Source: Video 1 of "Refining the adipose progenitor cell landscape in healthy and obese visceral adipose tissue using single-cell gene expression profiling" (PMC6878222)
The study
The authors use single-cell RNA sequencing to group adipose progenitor cells from the epididymal (visceral) fat of adult male FVB mice, sort the groups by surface markers, and compare their growth and differentiation in culture.

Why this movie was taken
It is one of five matching movies, one per sorted group. This one shows cluster 1 (Sca1-positive, CD31/CD45/Ter119-negative; CD55 high, CD81 low). Cells were grown to confluence in a 96-well plate, then switched to adipocyte differentiation medium (insulin, rosiglitazone, serum). Single panel, IncuCyte ZOOM: grey is the transmitted-light image; red is BODIPY 558/568 C12, a fluorescent lipid stain present in the medium. The paper does not explain the diffuse red at the frame edges. The clock (bottom right) gives time since induction, from day 0, 0:00 to day 7, 12:00. Scale bar 300 µm; field 1.70 x 1.27 mm. The diet of the donor mice is not stated for this assay.

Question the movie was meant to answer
After induction, does lipid staining change in this sorted population, and if so when, where and in how many cells?

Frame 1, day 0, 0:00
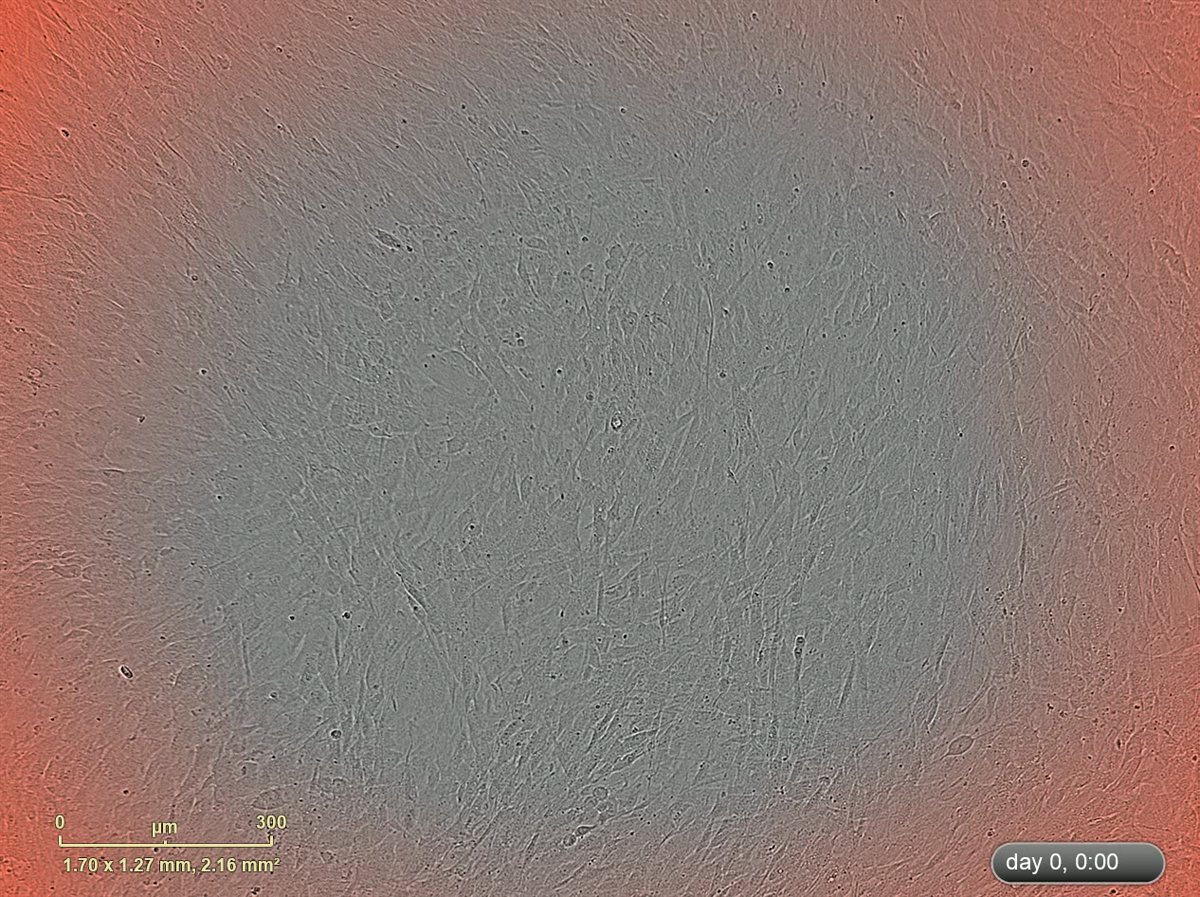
These are adipose progenitors, the fibroblast-like stromal cells of visceral fat that can become new adipocytes. In this sorted CD55-high, CD81-low group, the cells have just been told to differentiate. Rosiglitazone activates PPARγ, the master regulator of the fat-cell programme, while insulin promotes glucose uptake and lipid synthesis and restrains lipolysis. Cells that respond normally switch on lipid-handling genes over days, round up from their spindle form and store triglyceride in droplets. BODIPY C12 is a fatty-acid analogue that cells can take up and store, so bright, droplet-shaped signal inside cells would report lipid storage. The experiment asks how many cells in this group do this, and when. In other fat depots, CD55-positive progenitors are often less committed and respond poorly to weak induction, so a uniform response should not be assumed.

At induction the cells are still undifferentiated: they form a confluent sheet of thin, elongated cells, packed side by side in locally aligned streams, with only scattered rounded cells or debris. No cell shows a distinct BODIPY-filled droplet cluster. The BODIPY-channel haze toward the field edges follows no cell outlines, so it is probably background, perhaps dye in the medium, and cannot be counted as stored lipid.

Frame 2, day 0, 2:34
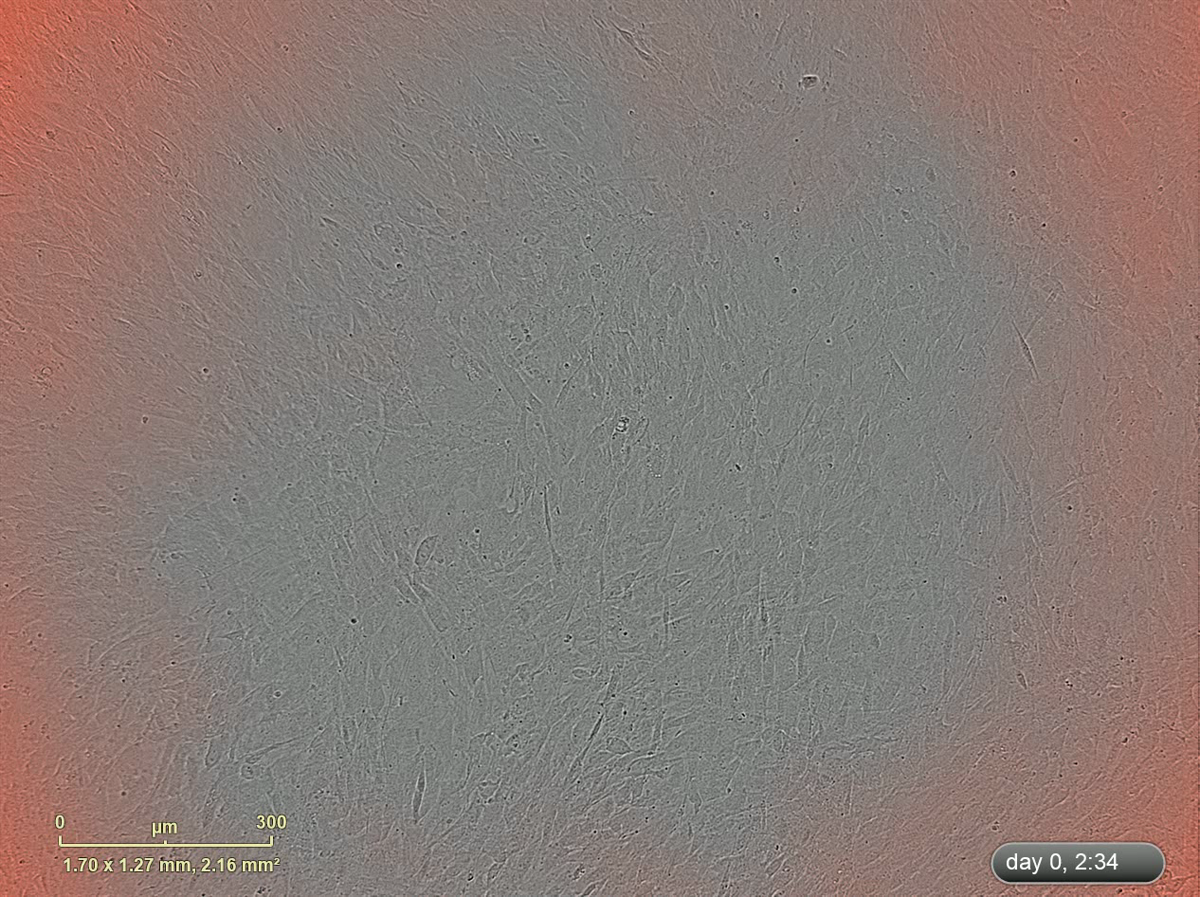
The progenitors have not visibly begun to store lipid. They remain a confluent sheet of spindle-shaped cells in the same aligned streams, and no cell shows a BODIPY-filled droplet cluster. This is expected at two and a half hours: rosiglitazone can engage PPARγ within this time, but in other adipogenic cultures building the enzymes and droplet-coat proteins needed for visible triglyceride storage takes a day or more. Any early response is therefore probably transcriptional and invisible here.

The sheet is not static. Some of the more conspicuous spindle and refractile cells are no longer where they were, and others stand out elsewhere, which suggests cells shifting or changing shape within the layer, though two frames this far apart cannot track individuals. The BODIPY-channel haze has changed its outline slightly but still crosses cell boundaries smoothly, supporting background rather than uptake.

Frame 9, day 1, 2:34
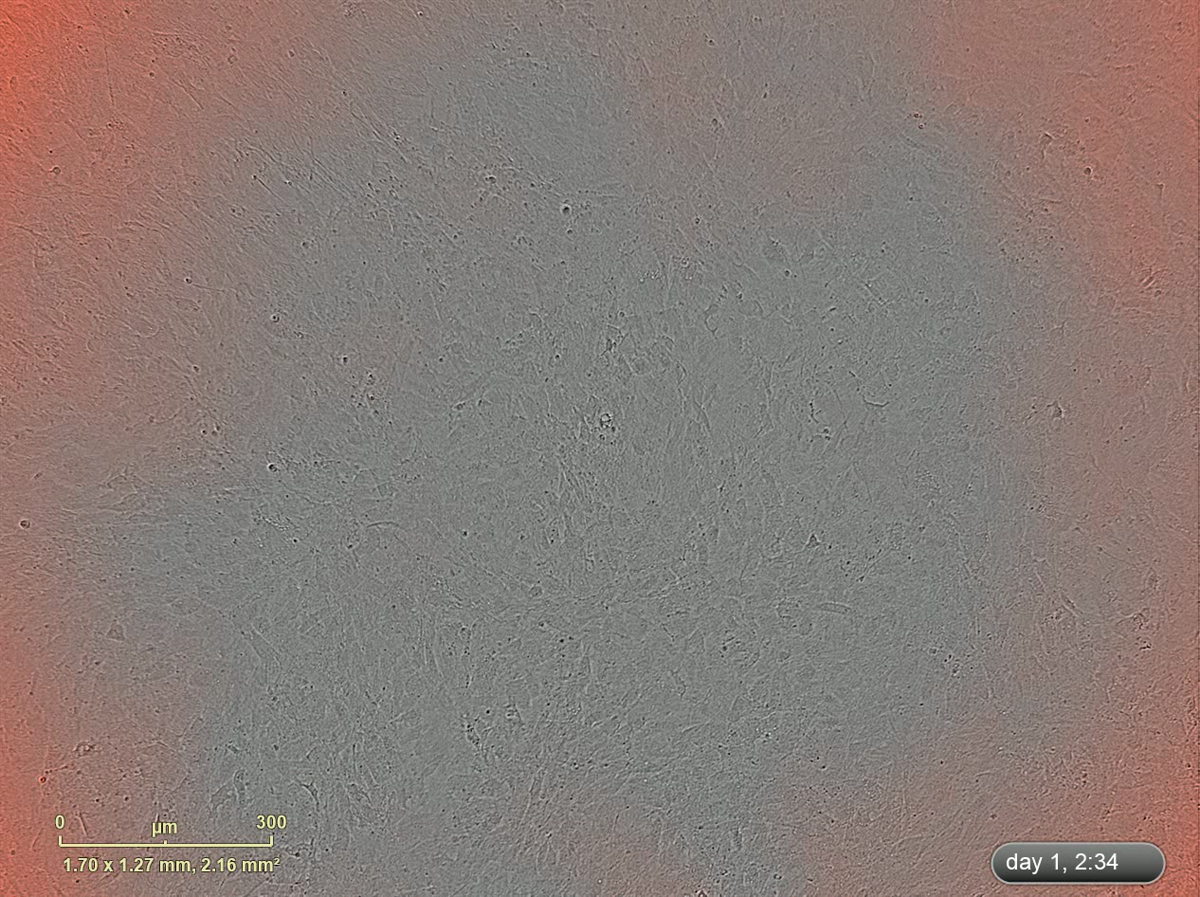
The progenitors are changing shape before any of them visibly stores fat. Over this day the slender, parallel spindles become less distinct, mostly in the second half, and by day 1 many cells in the centre look flatter and broader, with granular texture between them. Aligned streams persist best toward the upper left. In other adipogenic cultures, dissolution of the actin cytoskeleton accompanies the change from progenitor to adipocyte form (PMC10174720), so this could be early commitment. It could equally be crowding or spreading in insulin and serum; a progressive focus shift is unlikely, because image sharpness holds steady from 2:34 on day 0 to 2:34 on day 1.

No cell shows a BODIPY-positive droplet cluster, so the granules cannot be called lipid; they may be vesicles, debris or droplets too small to register. Isolated rounded cells appear and vanish without accumulating, consistent with occasional division, detachment or death. The sheet stays confluent, with no sign of widespread loss, and the BODIPY-channel haze only fluctuates, still unrelated to cell outlines.

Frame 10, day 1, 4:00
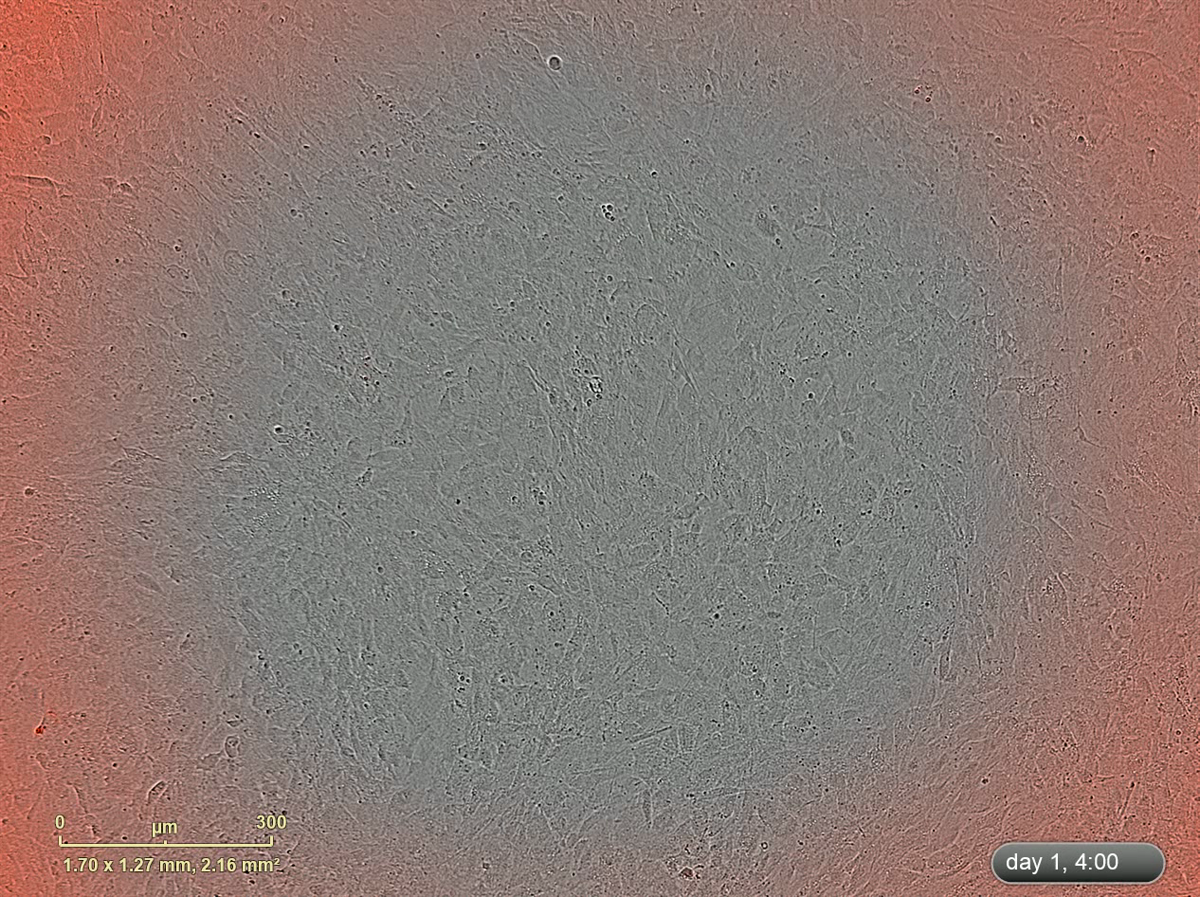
The progenitors still show no clear lipid storage just over a day after induction. They remain a confluent sheet of short spindles and flatter, broader cells, and none of those in the centre contains a distinct BODIPY-positive droplet cluster. Refractile granules stand out more sharply in a few cells, but similar clusters were already there and lack distinct BODIPY signal. They could be vesicles or early droplets too small to register.

Near the lower left edge, one compact body with a thin, curved process carries a local BODIPY signal. A fainter body, also with processes, lay about 25 µm away relative to the field ninety minutes earlier. It is probably a small, motile cell holding lipid or engulfed material, though a shrunken, dying cell remains possible.

Recognisable granule clusters and rounded cells shift together by about 50 µm, so this is field displacement rather than migration. Cell outlines are also crisper, yet the streams in the centre regain only part of their alignment, so focus explains little of the earlier loss of spindles. The BODIPY-channel haze now forms a smoother ring across cell boundaries, again favouring background over uptake.

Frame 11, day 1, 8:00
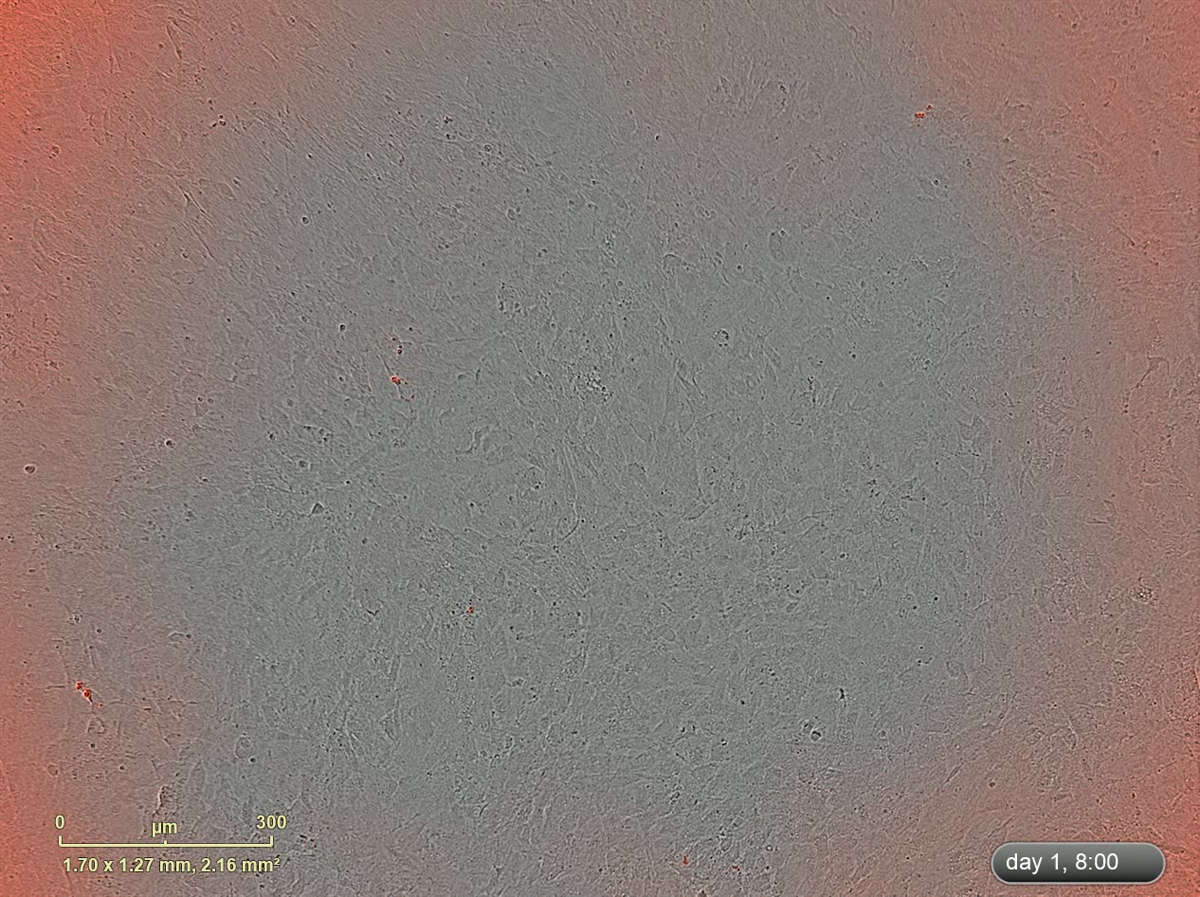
A handful of cells or cell-sized bodies now concentrate BODIPY, while nearly all the progenitors still show no distinct lipid storage. Compact, punctate signal stands out at about half a dozen scattered sites, including left of centre and near the upper right edge. Some lie close to where dark granules were already present, so those granules may have taken up the dye or become bright enough to register.

Near the lower left, a small cluster of BODIPY-positive spheres sits beside thin processes, tens of micrometres from the earlier labelled body. If it is the same object, it has again moved relative to neighbouring cells while keeping its processes, which supports a live, motile cell carrying lipid or engulfed material, but the gap prevents certain tracking.

These may be the first, unusually early lipid-storing cells; dying cells or dye-binding debris remain plausible for the others. The surrounding sheet stays flat and confluent, without widespread rounding, so there is no population-wide conversion yet.

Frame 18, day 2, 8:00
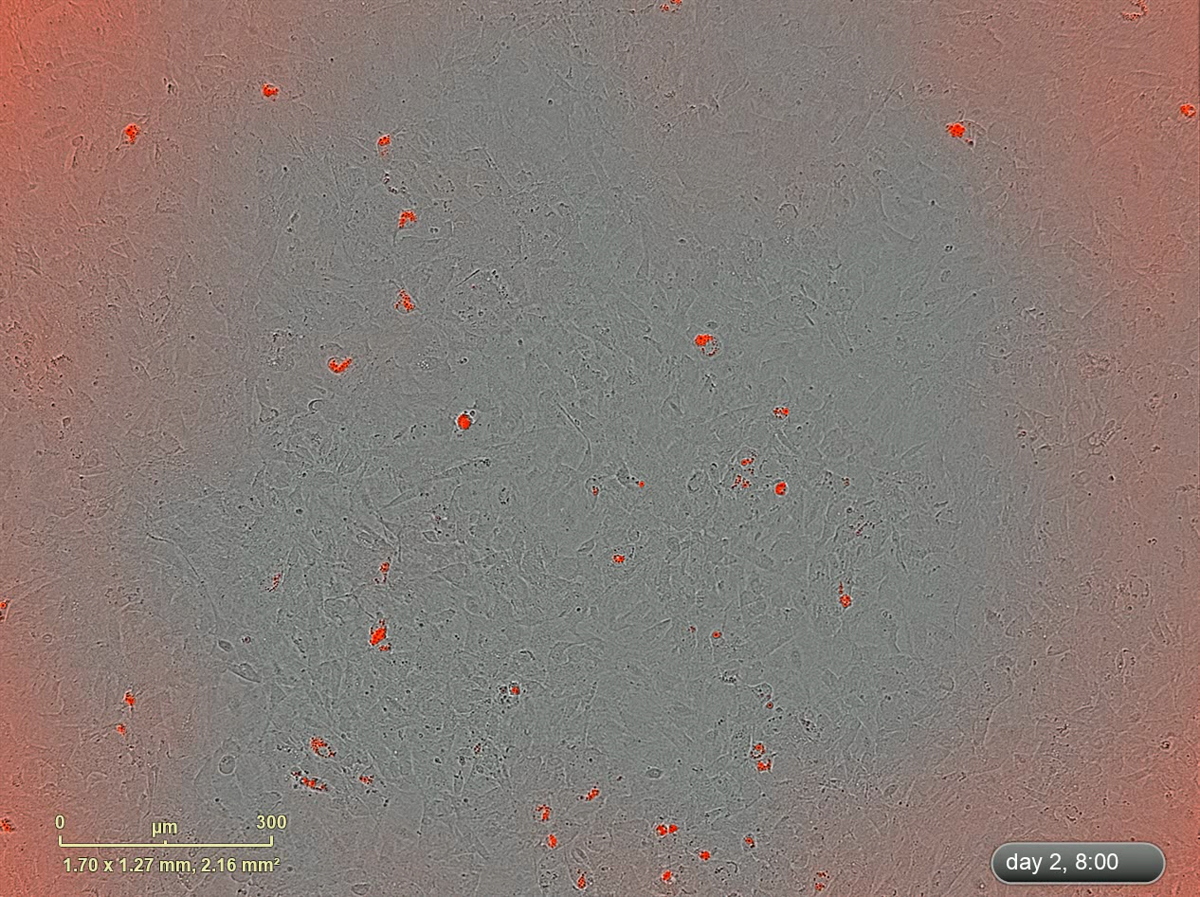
A small minority of the progenitors has begun storing lipid, while most of the sheet has not. BODIPY-positive cells rise from about half a dozen to roughly 35–40, with the steepest increase between 16:00 on day 1 and the start of day 2, then slower additions. The signal is granular and packed inside cell bodies, as expected for multiple small droplets, probably fed by PPARγ-driven fatty-acid uptake and triglyceride synthesis.

Left of centre, two cells can be followed with fair confidence as they brighten; at least one goes from a stretched form with processes to a compact, rounded one, a shape change typical of early adipocytes. This makes my debris explanation less likely for the earlier signals there, although dye uptake alone does not prove differentiation.

The responders are mostly scattered, with more along the lower edge, so cells seem to cross the threshold individually rather than as a spreading front. Their unlabelled neighbours remain flat and broad. Perhaps only a committed subset responds early, or the others are slower.

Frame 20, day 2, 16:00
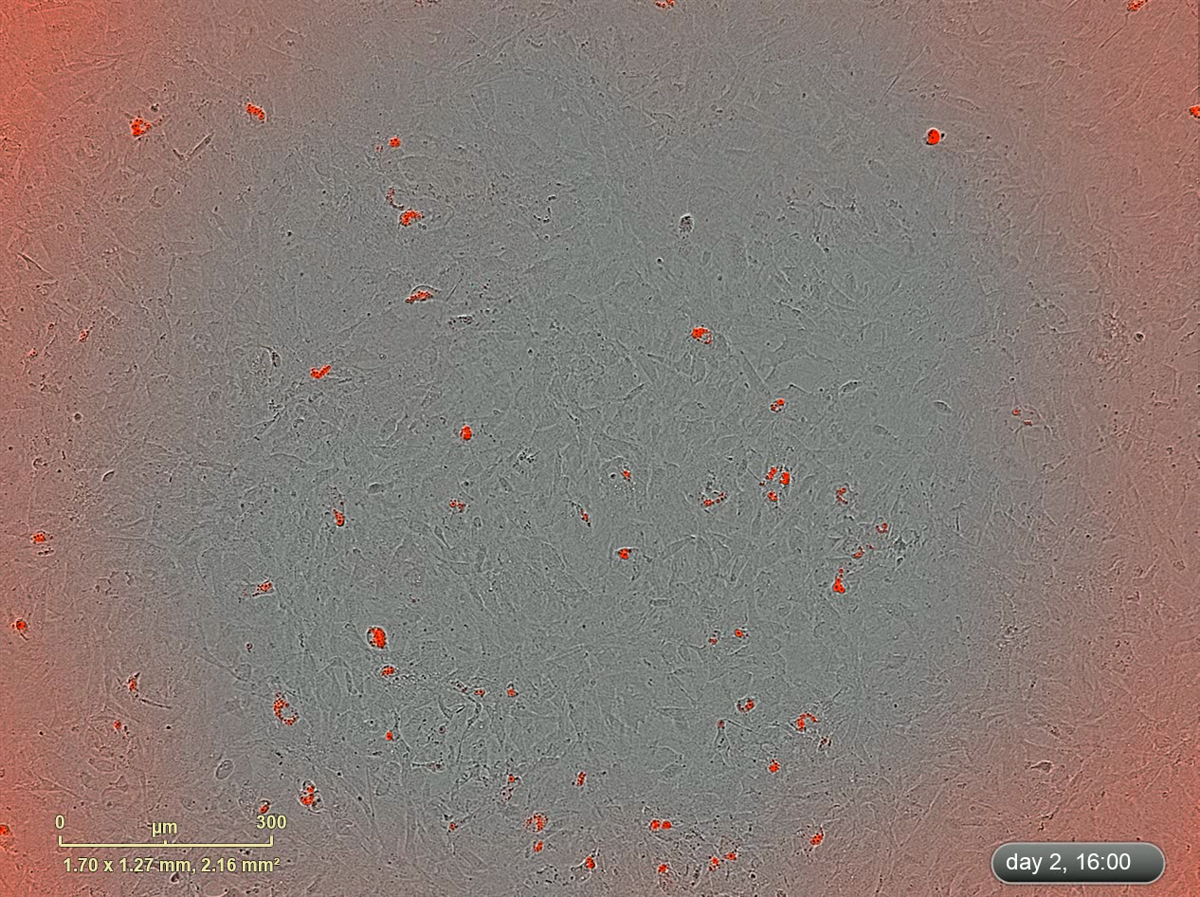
More progenitors are joining the lipid-storing minority, while most of the sheet remains unlabelled. BODIPY-positive cells or cell-sized clusters rise from about 40 to roughly 50–60, a modest gain compared with the steep first wave. Right of centre, a patch that held dark granules with almost no BODIPY gains faint puncta by 12:00 and several clearly labelled cells by 16:00. This supports at least some granules being young droplets, filling as fatty-acid uptake and esterification increase, although crossing the detection threshold would look the same.

Labelled cells are still changing shape and shifting tens of micrometres relative to neighbours, so early droplet storage has not made them immobile. One near the upper right rounds up, while one left of centre becomes more elongated, so my earlier emphasis on rounding was too simple: shape is not yet a reliable commitment marker. Additions remain scattered, with loose groups right of centre and toward the lower edge; locally shared timing could reflect related cells or local conditions.

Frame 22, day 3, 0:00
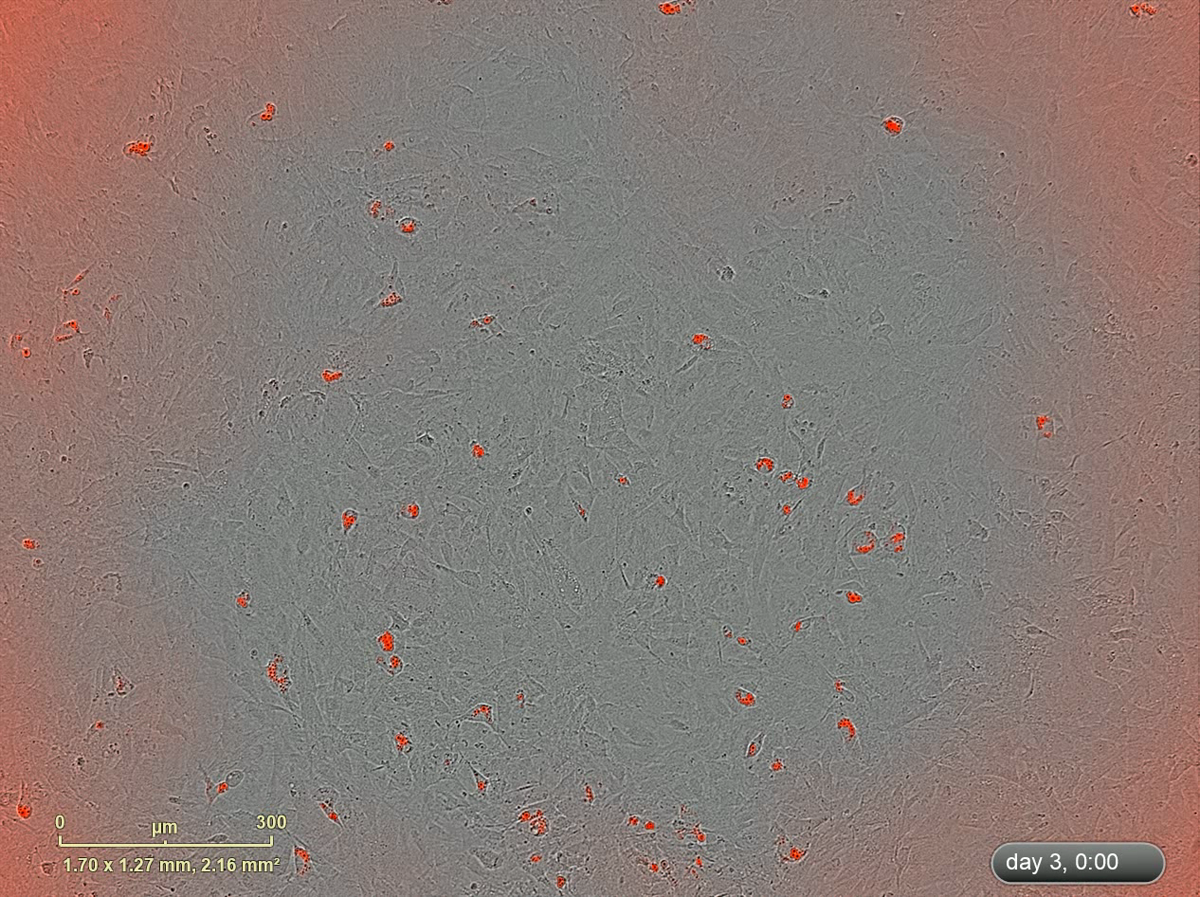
The lipid-storing minority is now mostly filling up, with only modest recruitment: BODIPY-positive cells or cell-sized clusters go from about 50–60 to 60–65, within counting error. In the group right of centre, one loosely granular cell compacts and brightens while shifting roughly 50 µm, and two neighbours that held only scattered puncta become well filled, probably as triglyceride synthesis outpaces lipolysis. Near the left edge, a faint patch becomes several labelled cells, another locally shared onset.

Droplets remain multiple and small. In one lower-left cell they curve around a clear area, probably the nucleus, which fits multilocular storage better than debris. Filling is not uniform: a strongly labelled neighbour looks smaller by day 3, perhaps from contraction or partial lipid loss.

The round labelled cell at upper right moves about 80 µm in four hours, then partly back. It could be a motile progenitor, or a rare contaminating phagocyte despite CD45 depletion. Most of the sheet remains flat and unlabelled, so slow or weak responders still dominate.

